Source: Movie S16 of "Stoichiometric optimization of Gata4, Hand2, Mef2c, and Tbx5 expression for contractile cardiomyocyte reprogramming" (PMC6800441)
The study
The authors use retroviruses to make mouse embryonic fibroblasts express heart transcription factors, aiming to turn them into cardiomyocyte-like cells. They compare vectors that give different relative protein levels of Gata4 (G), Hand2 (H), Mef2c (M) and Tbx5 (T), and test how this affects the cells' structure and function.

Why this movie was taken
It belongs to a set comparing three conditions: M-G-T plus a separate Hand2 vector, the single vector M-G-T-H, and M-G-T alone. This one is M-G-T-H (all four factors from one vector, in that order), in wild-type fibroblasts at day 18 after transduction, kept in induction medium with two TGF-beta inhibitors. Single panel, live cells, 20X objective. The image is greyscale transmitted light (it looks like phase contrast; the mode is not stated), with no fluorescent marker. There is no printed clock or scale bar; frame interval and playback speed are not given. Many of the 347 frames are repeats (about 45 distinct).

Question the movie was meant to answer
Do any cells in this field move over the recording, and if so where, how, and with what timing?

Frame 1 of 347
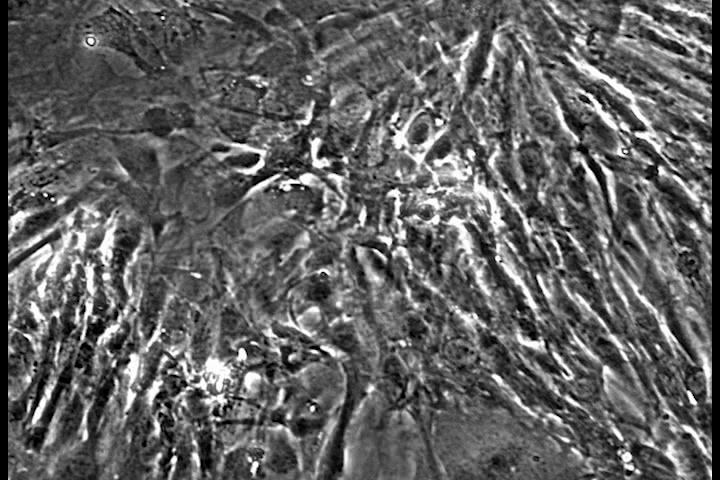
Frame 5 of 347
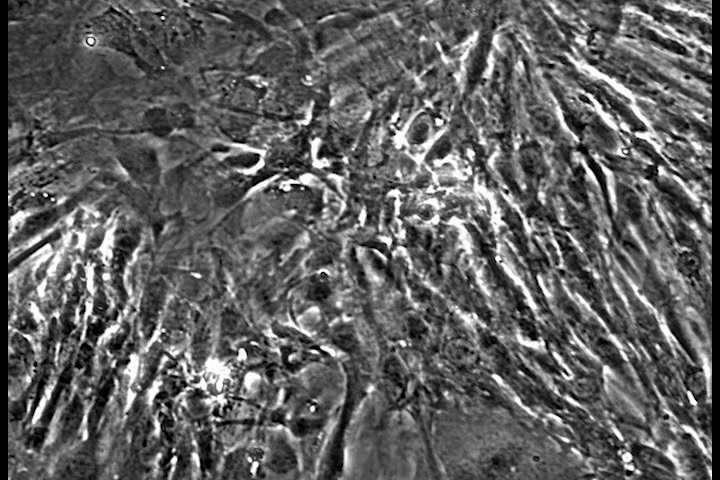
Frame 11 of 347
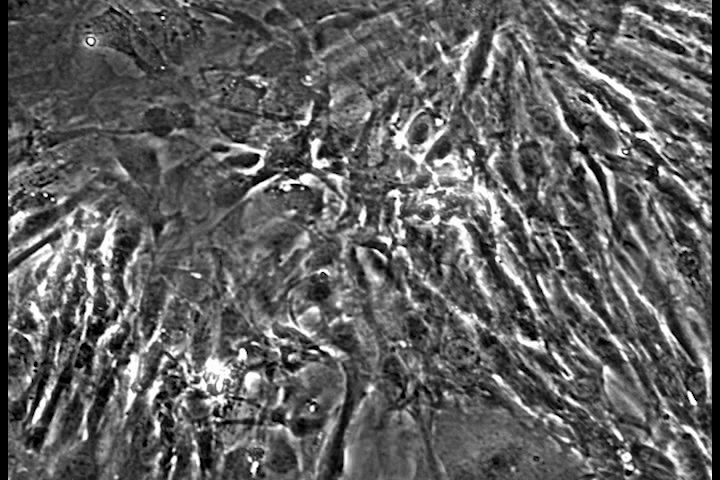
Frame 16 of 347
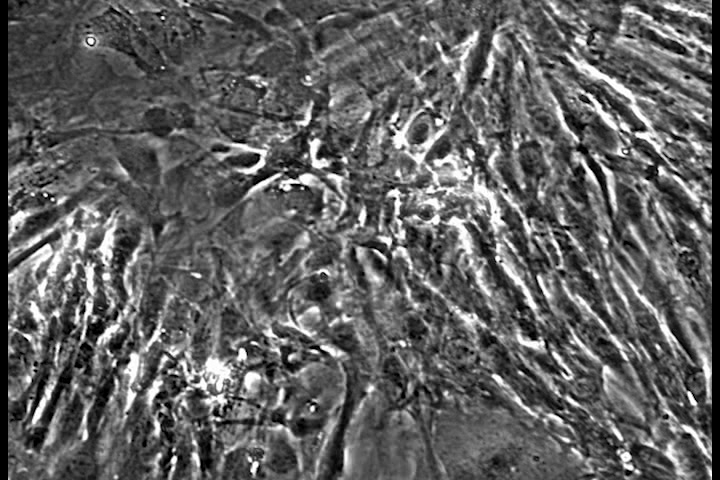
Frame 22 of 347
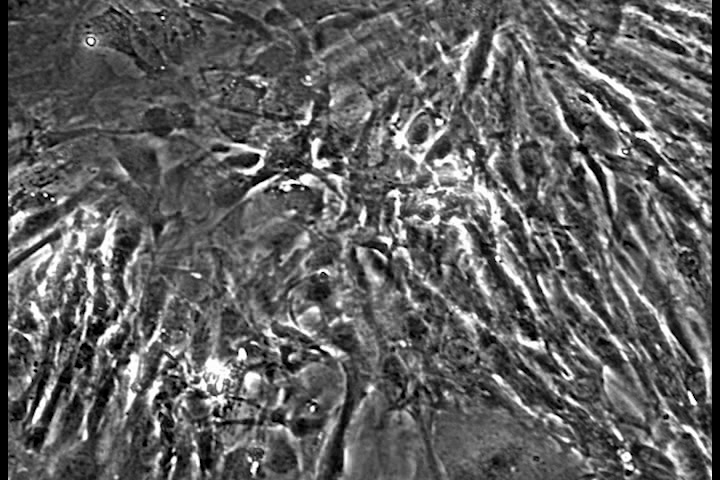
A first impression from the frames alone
Several rhythms coexist in one confluent sheet, with close neighbours in opposite phases. The frames show reversible shortening at several sites, each on its own schedule. The dark cell twitches irregularly every 8-19 frames, the lower fan cycles about every 25, the ridged cell's border about every 30, and the upper fan contracts twice about 40 frames apart. Near frames 56-61 the dark cell shortens while the ridged cell's border, a short distance away, relaxes. It is established that cardiomyocytes well coupled by gap junctions in a confluent layer tend to entrain to the fastest pacemaker. The inference is that the contractile machinery works here while electrical coupling is absent, patchy or interrupted by unreprogrammed cells. If so, assembly of contraction and assembly of coupling may be separable steps at day 18, which a count of beating areas would miss.

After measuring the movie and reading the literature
Neighbouring reprogrammed heart-like cells beat out of step
In one crowded sheet of fibroblasts turned into heart-like cells, patches contract at different measured rates, and a calcium movie of a sister culture shows most neighbouring cells flashing independently, so the patches measured do not follow one pacemaker; why they do not is untested.

The question is whether a sheet of reprogrammed fibroblasts beats as one tissue. The patches measured in this field do not. Why not is untested: no connexin stain, voltage recording or pacing exists for it.

The clip needed cleaning first. It is one pass of about 115 frames shown three times, with seven blended and two corrupted images. In the 36 true samples the twelve named points move by 0.8-2.1 pixels, while four of five still spots stay at 0.10-0.15. The motion is smoother in time than shuffled frames give, and its largest pattern holds only 15% of the variance.

Of eight points fitted, four share a cycle of 25-26.5 file frames, two on the ridged cell take about 29, the upper fan 42 and the opposite tract 48. The two slow rates rest on two contractions each; the firmest contrast is lower fan against ridged cell. The two ends of the ridged cell agree, as do two adjacent lower-fan points, so agreement can be detected.

Parts of the first reading fail. The dark cell moves but its rhythm is not resolved, and the site by the refractile cluster has no significant rhythm. Opposite phases are moments when unequal rhythms slide past each other. One close tract pair does alternate, but stretch by a neighbour would look the same. Nearby points also correlate more often than chance, so motion is partly shared or passed on mechanically.

Calcium is free of that pull. In the same-vector calcium movie, a different culture, 48 sites flash. Six of 22 pairs closer than 40 pixels are correlated above 0.5, but none of 69 pairs at 40-80 pixels. That movie is sparsely sampled, which lowers correlations. S15 and one M-G-T colony (S18) show different timings by eye on plots, without full cleaning; S7 is dominated by drift and does not support the claim.

The best account is several pacing units, in step only locally. Weak gap junctions, unreprogrammed cells in between, or unequal intrinsic rates could each explain it. Separate assembly of contraction and coupling is inference from one day.

The paper counts beating loci and calcium-active cells, and I found no discussion of timing; the Fig. S3 graph was not seen, only its legend. The nearest opened paper reports iCM groups beating in unison at day 18, another connexin 43 at iCM borders. Independent beating before coupling is known in ordinary heart cells (abstracts). What is left is a measured new case of a known kind.

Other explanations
1. Sparse sampling hides one shared wave (about 8%). Against: 8 or more samples per cycle at the lower fan, different periods, calcium pairs at chance. For: 36 samples only; many S2 transients last one sample and S2's frame interval is unknown, which lowers correlations.
2. One or two strong contractors drag a passive sheet (15% as the full account; certainly contributes). For: alternating mid-tract segments, above-chance correlations at short range. Against: one source cannot give several frequencies; calcium in S2.
3. Good coupling but islands isolated by unreprogrammed fibroblasts (35% as the main reason, competing with weak coupling). For: the paper says many transduced cells stay non-contractile. Not separable here.
4. One tissue with conduction block such as 2:1 (10%). For: 47.9 is near 2 x 25 and rests on two events. Against: 28.6 and 41.9 fit no small integer ratio of 26.
5. Drift, focus, lamp flicker, compression or loop splice (under 3%). Against: 4 of 5 quiet spots stay quiet, blends and end frames removed, slow brightness subtracted.

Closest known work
Nearest opened: PMC3935923 (passages): HNGMT plus SB431542 in MEFs, groups of iCMs beating synchronously at day 18 (its Movie S2; I did not see the movie). Same cell type, day and inhibitor; it reports synchrony within groups, while we find different rates between patches. The two are compatible. Left as new: measured rates of separate patches in one iCM field.
PMC4579788 (opened, passages): connexin 43 at iCM borders with A83-01 or Y-27632; isolated cells chosen for patching to avoid coupling. No field-wide timing.
PMC6482135 (opened, passages): same group, counts calcium-oscillating cells and beating loci, no timing found.
PMC7953844 (opened): beating iCMs, no synchrony statement in passages returned. PMC8247073 (opened): no match.
Abstracts only: PMC517946, isolated rat cardiomyocytes beat independently, then synchronise after contact; PMC3123623, fibroblasts bridge two myocyte networks; PMC8178324, single cells differ in interval before clustering.

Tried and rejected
One shared beat (rejected by SVD). Fixed antiphase of dark mass and ridged border (r = -0.16). A resolved dark-mass rhythm (autocorrelation -0.08). A rhythm at the site by the refractile cluster (p = 0.13); sites 2, 29 and 32 also miss p = 0.05. A count of independent units: 9, 14 or 20 depending on threshold, so none is claimed. Passes 2-3 as replicates: they repeat pass 1. S7 as replicate: slow drift dominates, median |r| 0.66, not detrended. In S15 and S18 the blend and end-frame filters removed nothing, so events near their last frames are not relied on. M-G-T-H versus M-G-T synchrony was not compared, with too few fields. Literature search covered open papers by title and abstract only.

